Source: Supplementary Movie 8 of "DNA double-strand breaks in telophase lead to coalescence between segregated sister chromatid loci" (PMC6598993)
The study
The authors arrest Saccharomyces cerevisiae in telophase (cdc15-2 mutants kept at 37 °C), when sister chromatids have already been separated into mother and daughter cell bodies. They then make DNA double-strand breaks and follow chromosome loci, nuclear DNA and the spindle by live microscopy.

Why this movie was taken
Most experiments use phleomycin, a drug that breaks DNA at random places. Here the I-SceI endonuclease is expressed instead, to cut one known site next to YEL023C, about 44 kb from the chromosome V centromere; often both sisters are cut. A tetO array beside the site marks the locus. The red signal is probably this array bound by fluorescent TetR; the colour is not stated, and the greyish patches are not explained. White outlines appear to be cell edges. One panel, single focal plane. The recording is stated as 2 min at 2 s per frame, probably after about 1 h of I-SceI induction; the file has more frames than this implies. No clock or scale bar.

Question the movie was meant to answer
How do the tagged sister loci behave, in position and shape, over time after a nearby cut?

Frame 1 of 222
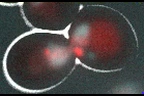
This is a budding yeast dumbbell held in telophase: mother and daughter still share a cytoplasm through the open neck because, without Cdc15 kinase, the mitotic exit network cannot trigger exit and cytokinesis. Chromosome segregation is already done. Normally an elongated spindle holds the two sister sets apart, and a locus only about 44 kb from its centromere should stay fairly near a spindle pole, deep in each body. I-SceI is meant to cut chromosome V beside the tetO array, often on both sisters, at a stage when each sister's repair template lies in the other cell body. The movie asks whether the cut sisters stay put, wander or approach each other.

The sisters still occupy separate positions here, but not symmetrically. One compact, strong TetR focus lies at the neck, just on the larger-vacuole-like side, while a weaker focus sits inside the other body beside a greyish patch that may be nuclear DNA. A neck position is unexpected for a pericentromeric locus and fits a sister displaced back toward its partner, as this study reports after breaks, though one frame cannot show direction or prove cutting. Fainter signal between the foci is probably unbound TetR in nucleoplasm spanning the neck; the broad round haze may be vacuolar. The weaker focus may simply lie out of the focal plane.

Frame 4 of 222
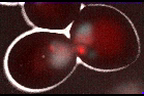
The two sister loci stay apart over what is probably a single new exposure, about 2 s. The weaker TetR focus makes the only convincing internal move, sliding a short way along the edge of the neighbouring greyish patch, partly along it and partly toward the neck. More than half of this move is shared by the strong focus, so the gap between the sisters closes by only about 6%. A step this small suits ordinary chromatin jiggling: thermal and ATP-dependent fluctuation of a locus tethered through its centromere to the spindle pole. It needs no motor-driven pull toward the partner.

The strong focus keeps its place at the neck beside the diffuse signal. Its small displacement is shared by the vacuole-like haze and the greyish patches, so it mostly reflects drift of the whole contents relative to the cell outline. Both foci look dimmer or tighter, but overall contrast dropped too, so this does not show compaction or loss of TetR. The weaker spot's smeared shape could be a slightly extended array, motion during exposure or defocus.

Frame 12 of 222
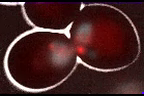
Both sister loci hold their positions over what is probably about two exposures (roughly 4 s), and neither makes a directed approach. The strong TetR focus stays at the neck, with only small shifts that the neck outline partly shares. The weaker focus stays at the edge of its greyish patch, so its earlier slide has not grown into a run toward the partner. This looks like confined chromatin motion, with each locus probably held by its centromere–spindle attachment and by surrounding chromatin. If the neck locus was displaced there after a break, it is now lingering rather than passing through.

The weaker focus became more compact and distinct, then faint again, while the neck focus went from slightly elongated to rounder. Reversible changes like these fit a locus bobbing through the single focal plane or blurring during exposure, which weakens the earlier idea that the weak array was stretched. Neither cutting nor repair can be inferred from them.

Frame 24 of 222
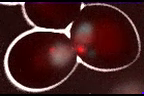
Over roughly three more exposures (about 6 s), the two sister loci remain in separate bodies and do not approach each other. The weaker TetR focus slides steadily back along the outer edge of its greyish patch, parallel to the neck, undoing its first displacement without changing its distance from the partner. A short slide out and back is what a locus on a flexible tether should do. It keeps to the side of the patch that faces away from the neck. If that patch is nuclear DNA, this is where a pericentromeric locus belongs in telophase: centromeres lead toward the spindle pole and the arms trail behind. That sister therefore looks normally segregated, while the neck sister is the unusual one, perhaps released or pulled back after a break.

The weaker focus brightens, then fades a little, again suggesting bobbing through the focal plane or small wobbles of the array. The neck focus keeps its size, so its array is not opening out. Faint signal reaches from it into the neck toward the other body. That could be unbound TetR in a nucleoplasmic bridge or a little extended chromatin, and it is not evidence of contact between the sisters.

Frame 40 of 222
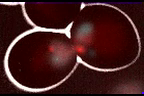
The two sister loci still do not converge over four to five more exposures (roughly 9 s). The spacing of the two TetR foci is essentially unchanged, as expected if each locus jiggles in place. The neck focus goes from round to narrow, then tilted, and ends lengthened toward the neck. These quick reversals suggest a flexible array wobbling or moving through focus, rather than chromatin being steadily drawn across. The weaker focus smears, then sharpens again, at the same outer edge.

The larger change is in the weaker focus's body, where the greyish signal fades, more on the side nearest the neck than at the far side. Diffuse TetR there stays about as strong as before and so stands out more clearly. This is therefore not an inflow of TetR. The greyish marker is probably bleaching as imaging goes on, while a small turn of the nuclear lobe leaves its densest part at the far side. TetR and the greyish signal overlap incompletely in both bodies, which weakens my earlier use of the grey patch as nuclear DNA, and with it the inference that this sister is normally positioned.

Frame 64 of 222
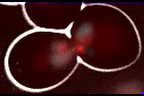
The weaker sister may now have moved inward toward its partner, the first sign of approach in this movie. Over roughly 13 s, its TetR focus first holds at the outer edge of the greyish patch. It then disappears there while an equally distinct spot appears nearer the neck, probably from one exposure to the next (about 2 s). That inner signal then broadens, while the neck focus stays put. If both are the same locus, the gap between the sisters shrank by about 30% in that step and by nearly 40% by the end. That is too large and quick for the confined jiggling I described earlier, and would suggest a loosened tether or a shift of the whole nuclear lobe. This study reports partial reversal of segregation after breaks, aided by the kinesin-5 Cin8, but no motor is visible here.

Identity is uncertain because no focus is caught between the two places. Loss at the edge and gain inside coincide, which favours one moving locus. The array could still have left the focal plane while a nucleoplasmic TetR pool rotated into it. The sisters have not met.

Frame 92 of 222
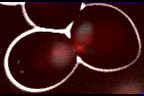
The approach suggested last time has not lasted: the two sister loci are again well apart. Over roughly 15 s, the concentrated TetR signal near the neck loosens and its peak slides outward through the greyish patch in small steps, becoming very diffuse midway. A faint spot then appears at the patch's outer edge and sharpens into a compact focus, about where the weaker sister sat before. This graded path fits a sister returning from a real excursion while partly out of focus, slower on the way back than on the way in. It is the behaviour of a tethered locus that can stray but is drawn or diffuses back. The signal is too blurred midway to follow one locus with certainty, so a turning nuclear lobe carrying the array through the focal plane remains possible.

The patch itself rounds up from a two-lobed shape and now overlaps the diffuse TetR signal better, probably because the nuclear lobe rotated or deformed. That partly restores the idea that it is nuclear DNA. The neck sister only jiggles, staying bright and compact, so it still appears confined there. The sisters do not meet.

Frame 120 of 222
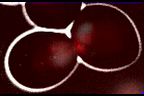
The weaker sister appears to repeat its earlier excursion without any net approach to its partner. Over roughly 15 s, its TetR focus fades at the outer edge of the greyish patch. Signal then gathers as a broad spot farther in, along the patch's side, before a faint spot returns near the outer edge. A second out-and-back cycle points to reversible motion within a confined region, perhaps the nuclear lobe rocking and carrying the locus through the focal plane, rather than a sustained pull toward the other sister. The TetR and greyish signals also partly separate again, so their overlap last time was temporary and is weak support for calling the patch nuclear DNA.

The neck sister stays in place, but its focus loosens and ends as a small, dimmer core in a wider halo. The array could be briefly extended, yet defocus or motion during exposure would look the same. Faint signal reaches into the neck, but the sisters do not meet.

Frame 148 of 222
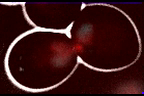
The cut sisters still do not meet, but over roughly 15 s the TetR signal comes closer to forming one continuous path through the neck. The weaker sister first sharpens again at its usual outer edge for a few seconds, then fades until no sharp focus remains by the end. Diffuse TetR then fills the neck-facing part of its body at about its starting strength, and the signal within the neck itself rises by about 14%. The greyish signal fades from that part and stays distinct only at the far side. The diffuse TetR is probably nucleoplasm holding unbound protein, set off more clearly as the other marker weakens or the nuclear lobe tilts. It would fit a nucleus still joined across the neck, as expected when telophase arrest blocks nuclear division, and such a channel could let a sister travel back.

The neck sister stays confined. Its loose halo tightens into a compact focus within several seconds, rounds up, then ends dimmer and stretched toward the neck. That reversal argues against lasting unravelling of the array after the cut. The pale speck beside it resembles specks elsewhere in the cell, so I do not count it as the other sister.

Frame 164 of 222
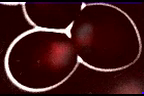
The long-confined neck sister may now have passed through the neck into its partner's body, the strongest hint yet of segregation reversing. Over roughly 9 s, its TetR focus first dims and draws out into a strand through the neck nearly three times its earlier length, joining the partner's diffuse signal. Then, from one exposure to the next (about 2 s), the strand vanishes and the weaker sister's body gains a rounder, much brighter TetR mass. Slow stretching followed by a sudden jump would fit extended chromatin, or a nuclear bridge under tension, losing its hold on one side and snapping back. A dark gap in the TetR signal now lies between the two bodies, so the whole bridge withdrew or left focus, not just the array. My description of the neck sister as stably confined therefore no longer holds.

The larger-vacuole-like body's grey patch and the cell outlines barely change, which argues against a whole-field focus shift. Still, the partner's body gains nearly three times as much TetR signal as the neck loses, and its greyish patch changes shape at the same moment. Its nuclear lobe must therefore also have turned or risen into focus. The new mass is broad, with no distinct foci. Coalescence of the sisters is possible but not shown.

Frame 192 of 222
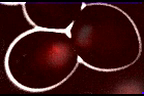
The neck sister does not return over roughly 15 s, so its loss looks more lasting than the weaker sister's brief fades, which fits recoil into the partner's body without proving it. There, the TetR mass first spreads away from the neck and becomes two-lobed, partly separating from the greyish signal. It then rounds up and overlaps that signal again, and a brighter spot forms on one edge before softening. Probably the nuclear lobe is rocking or relaxing, with an array coming into focus within unbound nucleoplasmic TetR.

Only one spot resolves. It could be two sisters lying too close to separate, or just the resident sister with the other out of the focal plane; the lack of a second resolved focus cannot decide.

The larger-vacuole-like body keeps its greyish patch and faint TetR beside the neck. If these mark nucleus, that lobe has not emptied across, so any regression would involve this locus and nearby chromatin rather than the whole chromosome set.

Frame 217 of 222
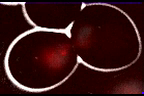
A sister locus now seems to lie on the neck-facing side of the smaller-vacuole-like body's nuclear lobe, which fits a partly reversed segregation better than the outer-edge position seen for much of the movie. Over roughly 13 s, the soft TetR spot on the lobe's edge shifts step by step toward the neck, then sharpens into a compact focus and lingers there for the last 5 s or so. The surrounding diffuse TetR spreads slightly the other way, so drift of the whole lobe cannot explain the shift. The locus probably moved within the nucleus, or the lobe rotated and brought it into focus. A cut chromosome arm with a looser tether could explore this much space, but so could chromatin carried by a turning nucleus.

The focus could be the former neck sister after its passage, the resident sister, or both unresolved. By the end a second, broader and fainter TetR maximum lies on the far side of the lobe, about half as far away as the sisters were at the start. It could be the other sister out of focus, so the two may share this body without touching, or simply nucleoplasm; coalescence remains unproven. The opposite lobe keeps its greyish patch and weak TetR beside the neck, again suggesting no wholesale nuclear regression.

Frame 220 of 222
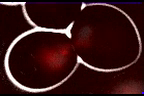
The visible sister locus stays on the neck-facing edge of its nuclear lobe over what is probably a single new exposure, about 2 s. Its TetR focus only softens and dims slightly, without shifting along the lobe, so the recent step toward the neck has paused. A locus lingering here fits chromatin confined by its surroundings, and the softening is small enough to be wobble of the array or slight defocus.

Weak TetR signal within the neck rises a little, more on the focus's side than on the opposite lobe's, but stays far below its level when the strand spanned the neck. That is compatible with one nucleoplasm still thinly joined across the neck, but it shows no locus crossing. The thin pale arc in the neck resembles stray outline specks elsewhere, so it is not evidence of a septum or cytokinesis. The fainter maximum on the lobe's far side persists without sharpening. Still only one sharp focus resolves, leaving transfer and coalescence of the sisters possible but unproven.

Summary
In a cdc15-2 telophase arrest, separated sister chromatids occupy two cell bodies that still share cytoplasm, so a cut sister could reach its partner only through the neck. Times assume the file spans the stated 2 min. From 0 to about 75 s, one strong TetR focus lingered just on the larger-vacuole-like side of the neck, jiggling and changing shape reversibly. Its weaker partner sat deeper in the other body and made two apparent inward excursions. The first, at about 30 s, closed over a third of the gap and was undone over some 15 s; the second, at about 55–65 s, was smaller. A loosely tethered locus or a rocking nuclear lobe could do this. Around 80–88 s, the neck focus dimmed and drew out through the neck to nearly three times its length. It then vanished within one exposure, as its partner's body gained a broad TetR mass. It did not return. From about 112 s a compact focus lay on that lobe's neck-facing side, with a fainter maximum across the lobe. Greyish signal, though fading, stayed in both bodies, arguing against wholesale return of the nucleus.

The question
The movie answers it partly. The tagged loci were mobile but mostly confined, with back-and-forth movements and reversible rounding, widening and stretching (frames 1–120). The clearest change is the neck focus stretching and disappearing between frames 148 and 164, with TetR gain in the partner's body; this fits a sister passing to its partner, and so partial reversal of segregation. The authors' legend reads it this way, as unstable coalescence, and another I-SceI cell of the study (Movie 9) also shows a locus drawn out at the neck before a focus appears on the far side. The TetR gain here was nearly three times the neck's loss, so the receiving lobe also came into focus. Frames 192–220 show no return and only one sharp focus. Coalescence is therefore possible but not shown. In the study's mock-treated cell (Movie 4) the DNA masses sit over 60% of the dumbbell's length apart, whereas the greyish patches here are only about a quarter apart from the start. If those are DNA, the nucleus had already drawn in before filming. One cell without an uncut I-SceI control or a readout of cutting cannot show that the break caused this.

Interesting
The neck focus stretched before a sudden loss. Chromatin or a nuclear bridge under tension may have released and recoiled. Confidence is low to moderate; fast z-stacks with a nuclear-envelope marker, comparing I-SceI cells with and without the site and with and without Cin8, would test this.

The sisters behaved unequally: one lingered at the neck while the other sat deeper. Perhaps only one was cut, or one lost its tether. The asymmetry is clear, its cause uncertain. Spindle-pole and mother-daughter markers, with cutting scored per cell by a repair-protein focus such as Rad52, could separate these.

In the larger-vacuole-like body, diffuse TetR consistently extended past the greyish patch toward the neck, whereas overlap in the other body fluctuated, partly because the greyish marker faded. The nucleus may be subdivided, with trailing nucleoplasm or nucleolus facing the neck, or the grey may not be DNA. The arrangement is fairly secure, its identity is not. Histone and nucleolar markers imaged together with TetR would settle it.

